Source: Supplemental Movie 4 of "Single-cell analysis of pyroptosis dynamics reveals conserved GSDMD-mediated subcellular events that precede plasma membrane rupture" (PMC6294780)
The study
The authors trigger pyroptosis, a lytic form of regulated cell death, in primary mouse bone marrow-derived macrophages through different inflammasomes, and follow single cells by live spinning disk confocal microscopy.

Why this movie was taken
It is the mock-treated control for the films of toxin-stimulated cells in the same dyes. The macrophages (B6Nlrp1b+) carry a functional NLRP1b allele; no toxin is given here. The medium contains Annexin-V-FITC (green), which binds phosphatidylserine, and propidium iodide (PI), a DNA dye that enters cells whose plasma membrane has become permeable; PI is presumably shown in red, but the frames have no colour label. Left panel: transmitted light, apparently DIC. Right panel: fluorescence, maximum intensity projection. One frame every 3 min; the printed clock runs from 00:00 to 03:00, read as hours:minutes, with zero at the start of imaging. Scale bar 10 µm.

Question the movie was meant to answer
What do the cell's appearance and its Annexin-V and PI signals do over the imaging period without a pyroptosis stimulus?

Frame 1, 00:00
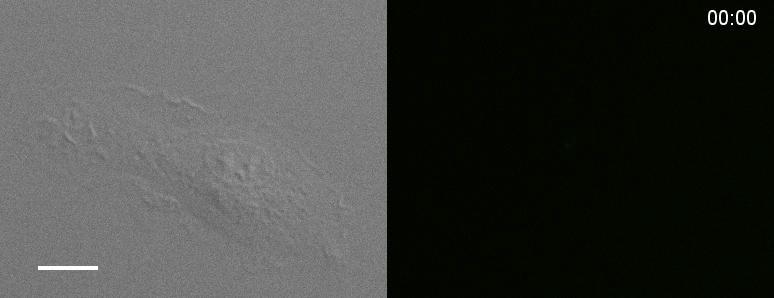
This bone marrow-derived macrophage is alive, well spread and intact as imaging begins. It is stretched over roughly 50 µm, with a thicker granular centre that probably holds the nucleus and crowded organelles. Thin lamellae surround the centre, and their ridged edges look like actin-driven ruffles, the structures macrophages use to explore and to take up fluid, although one frame cannot show them moving.

The cell carries a functional NLRP1b, a cytosolic sensor. In other work, anthrax lethal toxin cleaves NLRP1b, and proteasomal degradation of its N-terminal part frees a C-terminal fragment that activates caspase-1. Caspase-1 then cuts gasdermin D, whose N-terminal fragments form plasma membrane pores, and the cell swells and lyses. Without toxin, NLRP1b should stay autoinhibited.

The two dyes test the membrane in different ways. Annexin-V reports phosphatidylserine, which flippases normally keep on the inner leaflet; it binds when the lipid reaches the surface, or reaches inner-leaflet lipid once the membrane is torn. PI reports permeability by lighting up nucleic acids. Neither gives a clear signal now, apart from a barely detectable Annexin-V-channel haze near background, so lipid asymmetry and the barrier appear preserved. The control asks whether three hours of culture, dyes and illumination alone disturb this state.

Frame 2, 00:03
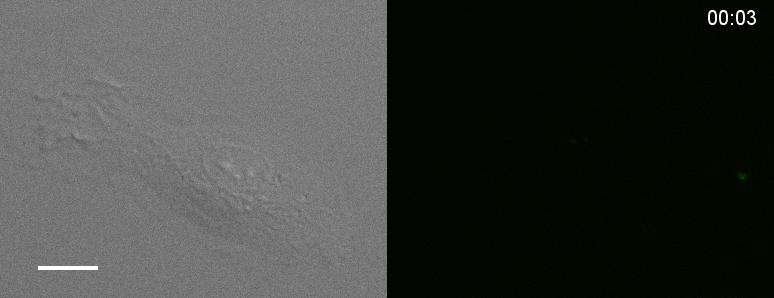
The macrophage is remodelling its edge, which supports the earlier reading of the ridges as ruffles. Within three minutes, the long ridge along its upper flank and the smaller one along its lower flank have gone, while the lamella at one end of the cell now carries a denser cluster of folds. Ruffles are typically built by Rac-driven, Arp2/3-branched actin and last only minutes, so these are probably new folds rather than the old ones relocated; one frame every 3 min cannot trace them. This turnover needs ATP and a working cortex, as expected of a living cell.

The thick centre now shows an oval outline enclosing a few bright bodies, probably the nucleus and its nucleoli, with no swelling or rounding.

A small Annexin-V spot has appeared just beyond the cell's visible margin, probably a phosphatidylserine-bearing vesicle or fragment drifting in. The cell surface remains essentially unlabelled and its nucleus excludes PI.

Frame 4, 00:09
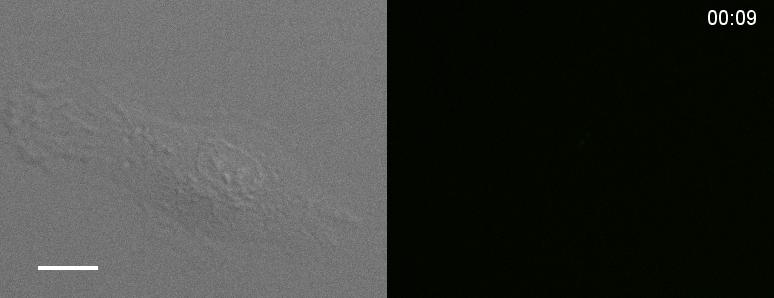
The macrophage pushes out its ruffled lamella while its body stays put. The front advances about 5 µm, mostly by 00:06 when it reaches the edge of the field, then gains little more. As the lamella spreads, its tall folds give way to lower, finer ones, probably because branched actin now drives the membrane outward along the substrate rather than up into ruffles. The nucleus barely moves and the opposite end stays extended, so this is exploratory spreading so far, not migration.

Small round granules now line the neck between lamella and nucleus. They could be macropinosomes or other endosomes coming in from the ruffles, but their formation was not caught. The nuclear outline remains oval, without ballooning.

The Annexin-V spot outside the cell is gone by 00:06, consistent with drifting material. Only near-background specks persist over the cell near the nucleus, perhaps autofluorescence or endocytosed probe, and no PI enters: the membrane remains a working barrier.

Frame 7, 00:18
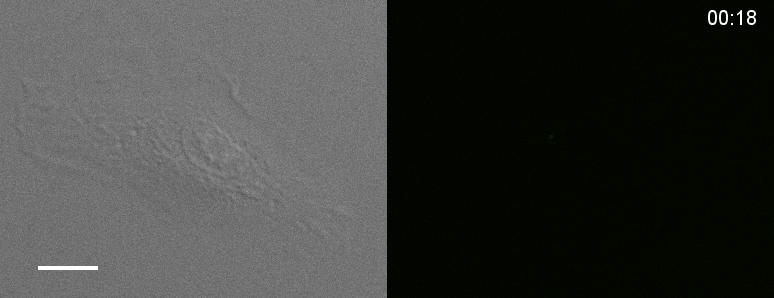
The macrophage draws in its first lamella and opens a second protrusive zone along its upper flank. A ruffle appears on the upper flank by 00:12, is faint at 00:15 and forms a sharp, folded ridge by 00:18. Meanwhile the first lamella flattens and its edge draws back about 3 µm. The nucleus shifts 4–5 µm the other way, so the distance between nucleus and front edge shrinks. Protrusion is probably being redistributed between competing Rac-active zones, as in macrophages that explore without a strong directional cue.

Actomyosin pulling against adhesions could move the nucleus. However, most of its shift comes by 00:12, when the tail tip appears to shift the same way, and no fixed landmark lies in view. A shift of the whole field therefore explains it equally well, and migration is not established.

The weak Annexin-V-channel speck moves in the same direction and stays on the front-facing side of the nucleus, which favours cell-associated material, such as endocytosed probe or autofluorescence, over background. A blurred Annexin-V glow at the field edge at 00:12 only is probably labelled material passing outside the cell. With no surface rim, no PI and no ballooning, the cell shows no sign of pyroptosis.

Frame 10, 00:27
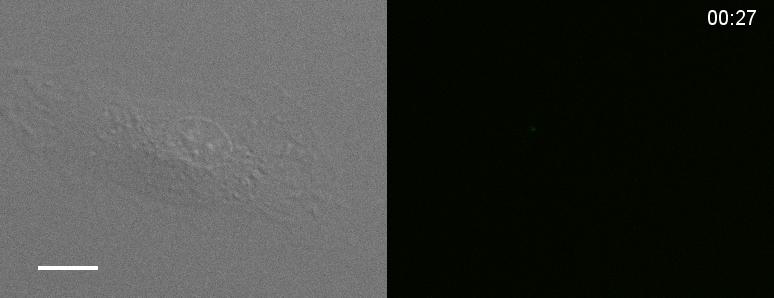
The macrophage pushes its first lamella forward again while reshaping its rear, so the earlier withdrawal was a pause. The lamella stays drawn in through 00:24, then by 00:27 reaches past the field edge, several micrometres further ahead of the nucleus. Its narrow tail shortens by a few micrometres and merges into a broader, thin sheet. Branched actin probably drives the front, while myosin II contraction and adhesion release may remodel the rear. The nucleus shifts only about 2 µm frontward and there is no fixed landmark to test this against, so both ends are changing shape without proof that the cell is migrating.

The upper-flank ruffle fades by 00:21; a longer ridge appears nearer the rear at 00:24 and is gone at 00:27. Rac activity there is probably brief, without establishing a lasting second front.

Granules crowd both poles of the nucleus, probably endosomes or lysosomes. The nuclear outline is sharper but not clearly larger, possibly from a focal change, so it is not evidence of swelling.

The weak Annexin-V-channel speck again advances with the nucleus, which is compatible with cell-associated material. Neither an Annexin-V rim nor PI entry is visible.

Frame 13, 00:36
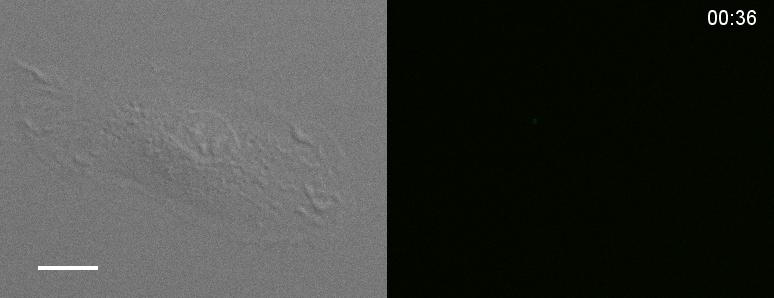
The macrophage stops extending its front and protrudes at both ends, so it no longer favours one pole. By 00:33 the front lamella has pulled back inside the field, while the former tail has opened into a broad, rounded lamella that carries tall folds by 00:36. Rac and Arp2/3 activity has probably spread to the old rear, easing the myosin II contraction there. Without a chemotactic cue, the two fronts would compete. The front is not switched off, since it raises new ruffles by 00:36. An upper-flank ridge lasts only around 00:30.

The nucleus moves about 2 µm rearward by 00:33, then partly returns. Force balance between the two ends could explain this, but so could slight stage drift; drift cannot produce the new lamella. The Annexin-V-channel speck follows the same path, as either cell-associated material or a shift of the field would produce.

With no Annexin-V rim, PI entry or swelling, the barrier holds through this vigorous remodelling.

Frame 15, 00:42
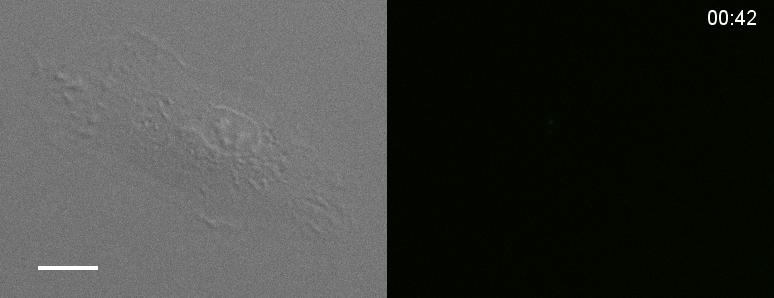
The macrophage swings its protrusive activity from one end to the other within six minutes, supporting two competing fronts rather than settled migration. At 00:39 the old rear dominates, raising a long curved ridge while folds at the original front fade. By 00:42 that ridge is gone and the rear lamella has narrowed, while the original front has spread into a broad lamella with a smooth upper margin and fresh folds. Rac-driven actin assembly probably shifts between the poles, which share limited actin and membrane tension. A small ruffle also rises on the lower flank.

The nucleus moves about 3–4 µm toward the old rear, mostly by 00:39, then nearly stops as the front reopens. The Annexin-V-channel speck lags, moving mainly after 00:39, so stage drift alone cannot explain both; it fits a mobile endosome, though slow diffusion is possible.

Granules stay crowded beside the nucleus. Without an Annexin-V rim, PI entry or ballooning, lipid asymmetry and the barrier still appear intact.

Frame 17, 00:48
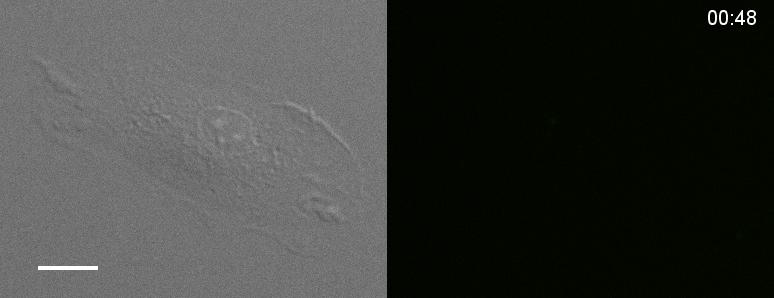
The macrophage swings its protrusive activity back to the old rear, so neither end keeps control. At 00:45 the original front keeps its broad outline but its folds fade, while a thin sheet spreads along the lower flank. By 00:48 the old rear has fanned out, with a sharp ridge about 15 µm long on its upper margin, dense folds at its tip and a thin rounded lobe below. The front has lost its smooth upper margin but carries a new ridge, so the poles do not strictly alternate; several Rac-active zones probably coexist.

The nucleus shifts only 1–2 µm toward the front, too little, without a fixed landmark, to say whether protrusion moves the body. Its outline stays oval and unswollen.

The Annexin-V-channel speck stays among the granules at the nucleus's front-facing pole, which fits an endosome or lysosome. Faint specks beyond the cell margin are probably drifting material. There is still no Annexin-V rim or PI entry.

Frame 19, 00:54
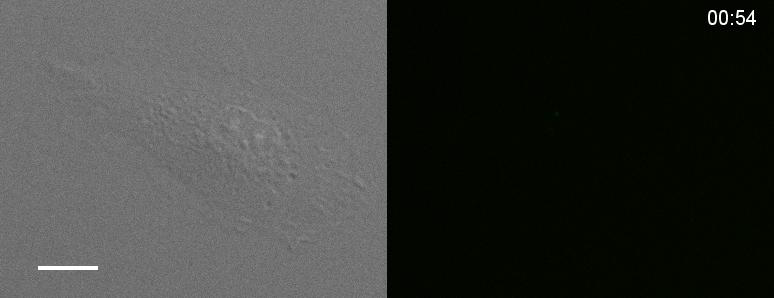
The macrophage takes its protrusions down at the old rear and, a little later, at the original front. By 00:51 the long ridge, tip folds and lower lobe of the 00:48 fan are gone, leaving scattered round profiles out to the cell margin. Some are probably macropinosomes sealed from collapsing ruffles, though small membrane folds would look similar and no closure was caught. The original front still carries a curved ridge then, but it fades by 00:54 as low folds return at the old rear.

The nucleus stays put until 00:51, then shifts 3–4 µm rearward together with its granules, while the front's tip moves about 2 µm the same way. Actomyosin contraction could do this, but stage drift would also carry all three together, so translocation is not shown. The nucleus's upper outline looks notched, perhaps from deformation or overlying organelles, but not swollen.

The Annexin-V-channel speck moves about 2 µm frontward while the nucleus is still, then returns as the nucleus shifts. The first step is against a still nucleus, which supports a mobile endosome. With no Annexin-V rim or PI entry, the collapsing ruffles reflect normal turnover, not lysis.

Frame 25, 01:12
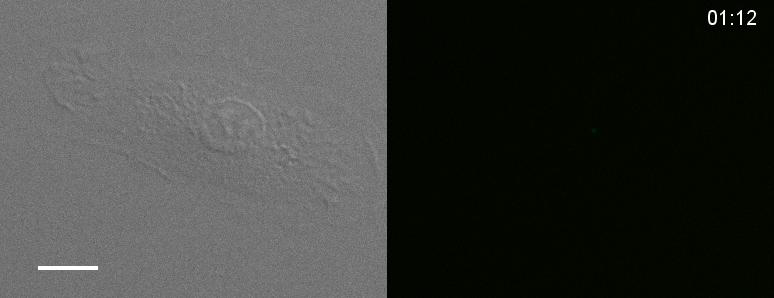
The macrophage now spreads at both poles together, then briefly favours its original front, which supports coexisting protrusive zones rather than strict alternation. That front raises folds at 00:57, and by 01:03 low ridges line much of the cell perimeter. At 01:06 the front opens into a broad lamella with a curved ridge and tall folds, while the old rear narrows. The lamella breaks up by 01:09 and leaves a small folded lobe at 01:12. Branched actin probably builds it, then disassembles or loses adhesion within minutes.

The nucleus drifts 2–3 µm toward the front, while the Annexin-V-channel speck travels about 7 µm the opposite way, to the nuclear margin. Stage drift cannot explain this. Microtubule-based transport of an endosome fits, although a surface-bound particle remains possible.

The nuclear notch has smoothed into a rounded oval, so it was a passing deformation or overlying organelles. With no ballooning, Annexin-V rim or PI entry, the cell stays intact past one hour.

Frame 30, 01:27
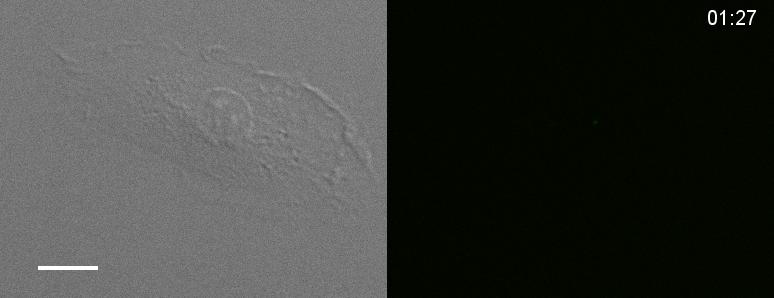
The macrophage keeps redistributing protrusion between its poles, with each reversal now taking as little as three minutes. By 01:15 the folded lobe at the original front has shrunk, while the old rear raises folds and a lower-flank ridge. A broad lamella then spreads along the rear's upper flank by 01:18 and breaks into short ruffles by 01:21. By 01:24 the original front has fanned out and the rear is quiet; three minutes later, the front fan is largely gone and a curved ridge over 20 µm long lines the rear's upper flank. Branched actin probably disassembles at one pole as it assembles at the other.

The nucleus shifts about 3 µm rearward by 01:21, then about 4 µm back as the front opens. A tug-of-war through actomyosin and adhesions could do this, but no fixed landmark excludes a shift of the field. Its outline flattens, elongates and rounds again without ballooning.

The Annexin-V-channel speck moves about 5 µm frontward, then returns to the nuclear margin, including a step of about 4 µm after 01:24 while the nucleus is nearly still. This shuttling fits bidirectional endosome transport. Lacking an Annexin-V rim or PI entry, the membrane still appears intact.

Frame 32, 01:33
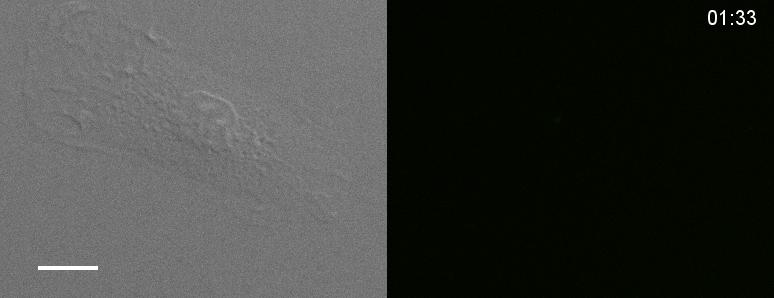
The macrophage hands protrusion back to its original front and draws in its old rear, so the cell looks strongly polarised again, at least briefly. At 01:30 both poles are still active: the long ridge on the old rear's upper flank is shortening and folds cluster at that tip, while a few folds rise at the front. By 01:33 the rear's folds are gone and it tapers to a tail, while the front has opened into a fan over 20 µm wide. Branched actin assembly probably dominates the front while myosin II contraction narrows the rear, though a very thin sheet there could escape DIC.

The nucleus shifts about 3 µm frontward, almost all after 01:30, as the fan opens. The timing fits pulling by the front but also a stage shift, which nothing in view can rule out. The nucleus flattens without swelling, and granules extend into the fan's base.

The Annexin-V-channel speck moves about 6 µm frontward, starting before the nucleus, as a transported endosome could. It dims, perhaps by leaving focus or losing signal. Neither an Annexin-V rim nor PI entry accompanies this retraction, which therefore looks like motility rather than death.

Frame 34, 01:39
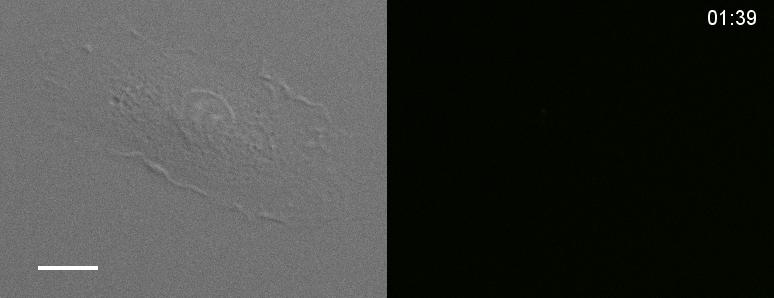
The macrophage loses its strong polarity within six minutes, so the single dominant front of 01:33 was only a brief state. At 01:36 the front fan has narrowed and its margin rises into a thick curled fold, probably because branched actin still assembles there while the edge no longer gains new ground. By 01:39 that fold is gone and only small folds remain. The tapered rear has meanwhile reopened into a lamella about 20 µm wide, with a ridge on its upper flank and a long, partly broken one along the lower flank. Rac-driven assembly has probably moved to the sides and old rear.

The nucleus shifts only about 1 µm, toward the front, so this reversal remodels the cell's edge without visibly relocating its body. Its oval outline shows no ballooning.

The Annexin-V-channel speck brightens at 01:36, then moves 3–4 µm frontward and dims. Its earlier dimming was therefore not simple irreversible bleaching. No Annexin-V rim or PI entry is visible, so the membrane barrier still appears intact.

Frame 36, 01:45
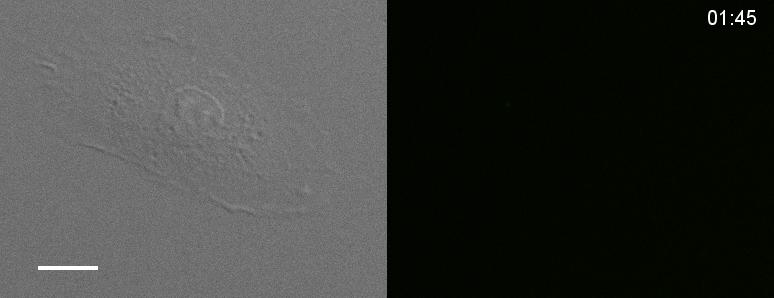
The macrophage concentrates its ruffling at the old rear and then dismantles it within three minutes, again without settling on one front. By 01:42 the lower-flank ridge of 01:39 has gone, while tall folds line the old rear's tip and long ridges run along the upper flank. By 01:45 these have mostly flattened, leaving a fresh ridge on the lower flank, a thin raised edge extending frontward from it, and small folds at the original front. Branched actin is probably assembling in short bursts around the perimeter, so the flanks take part as well as the poles.

The nucleus shifts 1–2 µm frontward by 01:42, then stops, too small a step to relate to ruffling without a fixed landmark. It stays oval and unswollen.

The Annexin-V-channel speck travels about 5 µm frontward by 01:42, outpacing the nucleus, then slows and brightens among the granules at the nucleus's front-facing pole. This fits an endosome joining that cluster. Neither an Annexin-V rim nor PI entry is visible.

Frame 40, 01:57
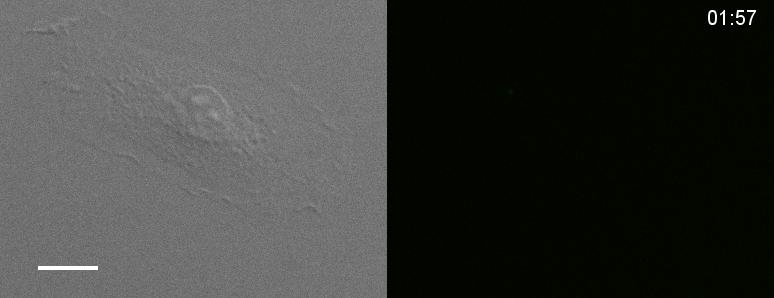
The macrophage runs protrusion from its original front, along its flanks and round to its old rear within nine minutes, which supports short bursts of actin assembly travelling or re-igniting around the perimeter. At 01:48 the front holds a broad fan with a curled fold on its lower side, while the rear narrows. By 01:51 the fan has subsided and separate ridges line both flanks; by 01:54 the rear is a wide lamella edged with folds. Three minutes later only short, low ridges remain there, and folds rise again at the front. Frames 3 min apart cannot tell a continuous actin wave from new Rac-active sites.

The nucleus moves about 2 µm rearward by 01:54, partly before the rear fan is evident, then slips slightly back. Its bright bodies, probably nucleoli, look sharper, but it is not clearly swollen.

The Annexin-V-channel speck moves 3–4 µm rearward by 01:51, then returns frontward, at first against the nucleus, so it remains mobile within the granule region. Nearly two hours in, no Annexin-V rim or PI entry appears.

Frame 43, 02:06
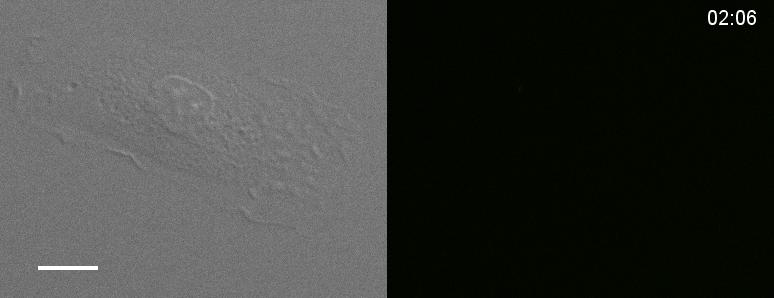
The macrophage again moves its main protrusion from the original front to the old rear, within about six minutes. At 02:00 the front opens into a broad lamella crowded with short folds and a looped ridge at its tip, while the rear narrows. By 02:03 the folds flatten but the margin stays spread, so branched actin has probably stopped lifting ruffles while adhesions still hold the sheet. A small folded lobe then appears at the rear and widens into a lamella over 20 µm across by 02:06, as a sharp lower-flank ridge rises.

The nucleus shifts 3–4 µm frontward, mainly after the front has spread, and keeps going as the rear reopens. Delayed actomyosin pulling is possible, but a steady shift of the field would look the same and no reliable landmark is in view. The nucleus elongates without ballooning.

The Annexin-V-channel speck, now barely above background, appears to move about 4 µm rearward, toward the nucleus, by 02:03, then partly back. It moves against the nucleus's shift, so stage drift cannot explain it. No Annexin-V rim or PI entry appears, so the membrane still looks intact past two hours.

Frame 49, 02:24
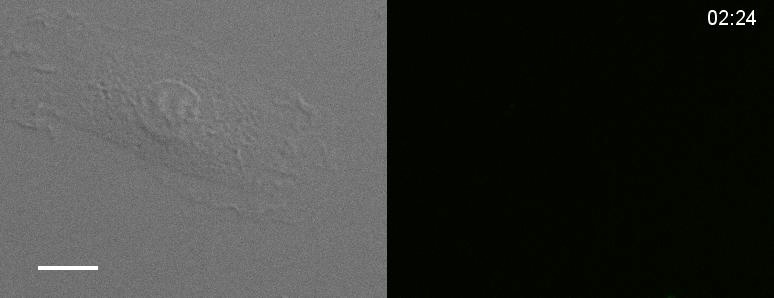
The macrophage again swings protrusion between its poles, but this time each phase lasts longer. The old rear dominates first: by 02:09 it is a broad lamella rimmed by a long ridge, which persists at the tip through 02:12 and shortens by 02:15 as folds rise at the original front. That front opens into a smooth-edged fan by 02:18; a long upper-flank ridge follows at 02:21, and by 02:24 both poles carry folds. Branched actin probably assembles at one end while it is dismantled at the other.

The nucleus appears to shift 3–4 µm rearward by 02:15, then 4–6 µm frontward by 02:24. A labelled particle at the field edge, outside the cell, shifts about 5 µm frontward over the same second interval. Most of that step is therefore the stage, not the cell: the body stays nearly in place while the edge is rebuilt. The nucleus rounds without clear swelling.

A bright, two-lobed Annexin-V particle overlies the cell's rear half at 02:18 only, and a dimmer one sits just beyond the front's upper margin at 02:12. Their one-frame visits suggest passing phosphatidylserine-bearing debris; shedding from this cell cannot be excluded. The original speck is now barely above background. Neither an Annexin-V rim nor PI entry follows, so the membrane still appears intact.

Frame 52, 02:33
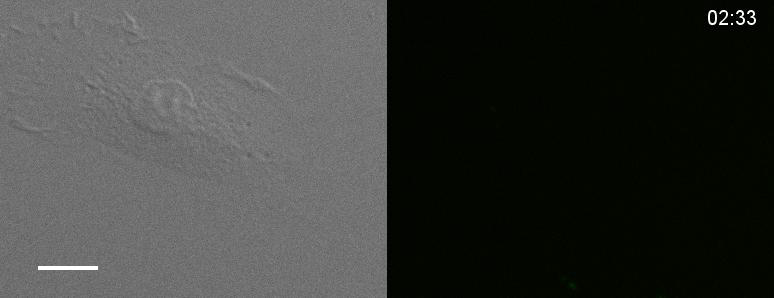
The macrophage completes another full swing from old rear to original front. By 02:27 the old rear is a broad lamella with ridges along much of its margin, while the front is quiet. By 02:30 that lamella has collapsed to a taper ending in a small folded knob, and by 02:33 its visible tip has withdrawn by roughly 5–6 µm relative to the nucleus as the front fans out with folds on both margins. Myosin II contraction and adhesion release probably draw the rear in, although a very thin sheet could remain. A separate ridge on the upper flank shows that actin assembly is not confined to the winning pole.

The nucleus keeps almost the same distance from a labelled particle stuck at the field edge at 02:27 and at 02:33. Its apparent shift between those times is therefore mostly stage movement: this swing rebuilds the two ends without carrying the body. The nucleus does not balloon.

A barely detectable Annexin-V-channel speck remains at the nucleus's front-facing pole, possibly the original one. Brighter Annexin-V particles pass outside the cell for single frames and are probably debris. A pinpoint in the presumed PI channel at 02:30, just beyond the upper flank and far from the nucleus, lasts one frame and is probably noise. The cell has no Annexin-V rim or nuclear PI.

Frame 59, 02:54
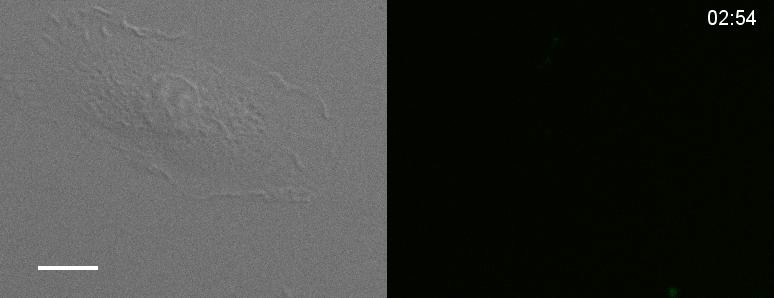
The macrophage completes another protrusion cycle: its old rear spreads, hands activity back to the original front, then reopens. By 02:36 the old rear is a broad lamella with a ridge on each flank, while the front is quiet. By 02:42 a ridge nearly 30 µm long lines the upper flank. The rear then narrows to a folded tip by 02:48 and the front fans out by 02:51, but by 02:54 both poles carry folds. Branched actin probably keeps re-igniting around the perimeter.

The nucleus appears to move about 4 µm rearward by 02:42, then 2–3 µm back, but the particle stuck outside the cell shifts about 3 µm rearward and 1 µm back. Most of the motion is therefore stage shift, and the nucleus stays within about 2 µm of one place while the edge is rebuilt. The largest remaining step, 1–2 µm frontward by 02:48, comes as the front becomes active, so a small pull is possible. The faint speck still approaches the nuclear margin, relative to both, as an endosome could.

A bright Annexin-V particle just beyond the old rear at 02:42 has moved about 4 µm by 02:45 and is gone by 02:48, so it is probably free debris. A faint thread over the upper flank at 02:54 could be debris too, or surface-bound. With no Annexin-V rim, PI entry or ballooning, the barrier appears intact.

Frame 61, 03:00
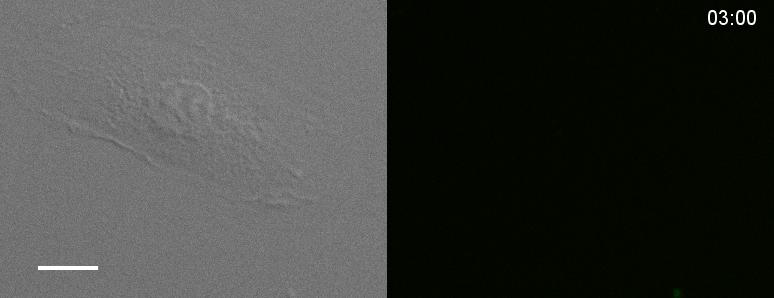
The macrophage ends the three hours as it began, intact and exploring in place. By 02:57 it spreads its old rear into a broad lamella with a curved ridge about 15 µm long, while a thin edge runs along the upper flank. By 03:00 both have largely faded, the rear tapers to a folded tip, and a lower-flank ridge of about 20 µm reaches toward the original front. Branched actin probably keeps re-igniting around the perimeter.

The nucleus moves about 2 µm rearward by 02:57 while the particle outside the cell stays put, so drift does not explain this step; pulling by the spreading rear remains plausible.

The Annexin-V thread vanishes by 02:57, favouring passing debris. Labelled particles suggest Annexin-V is active, but PI has no positive reference here. Without an Annexin-V rim, nuclear PI or ballooning, culture, dyes and illumination alone did not trigger visible lytic death in this one cell, consistent with NLRP1b staying autoinhibited.

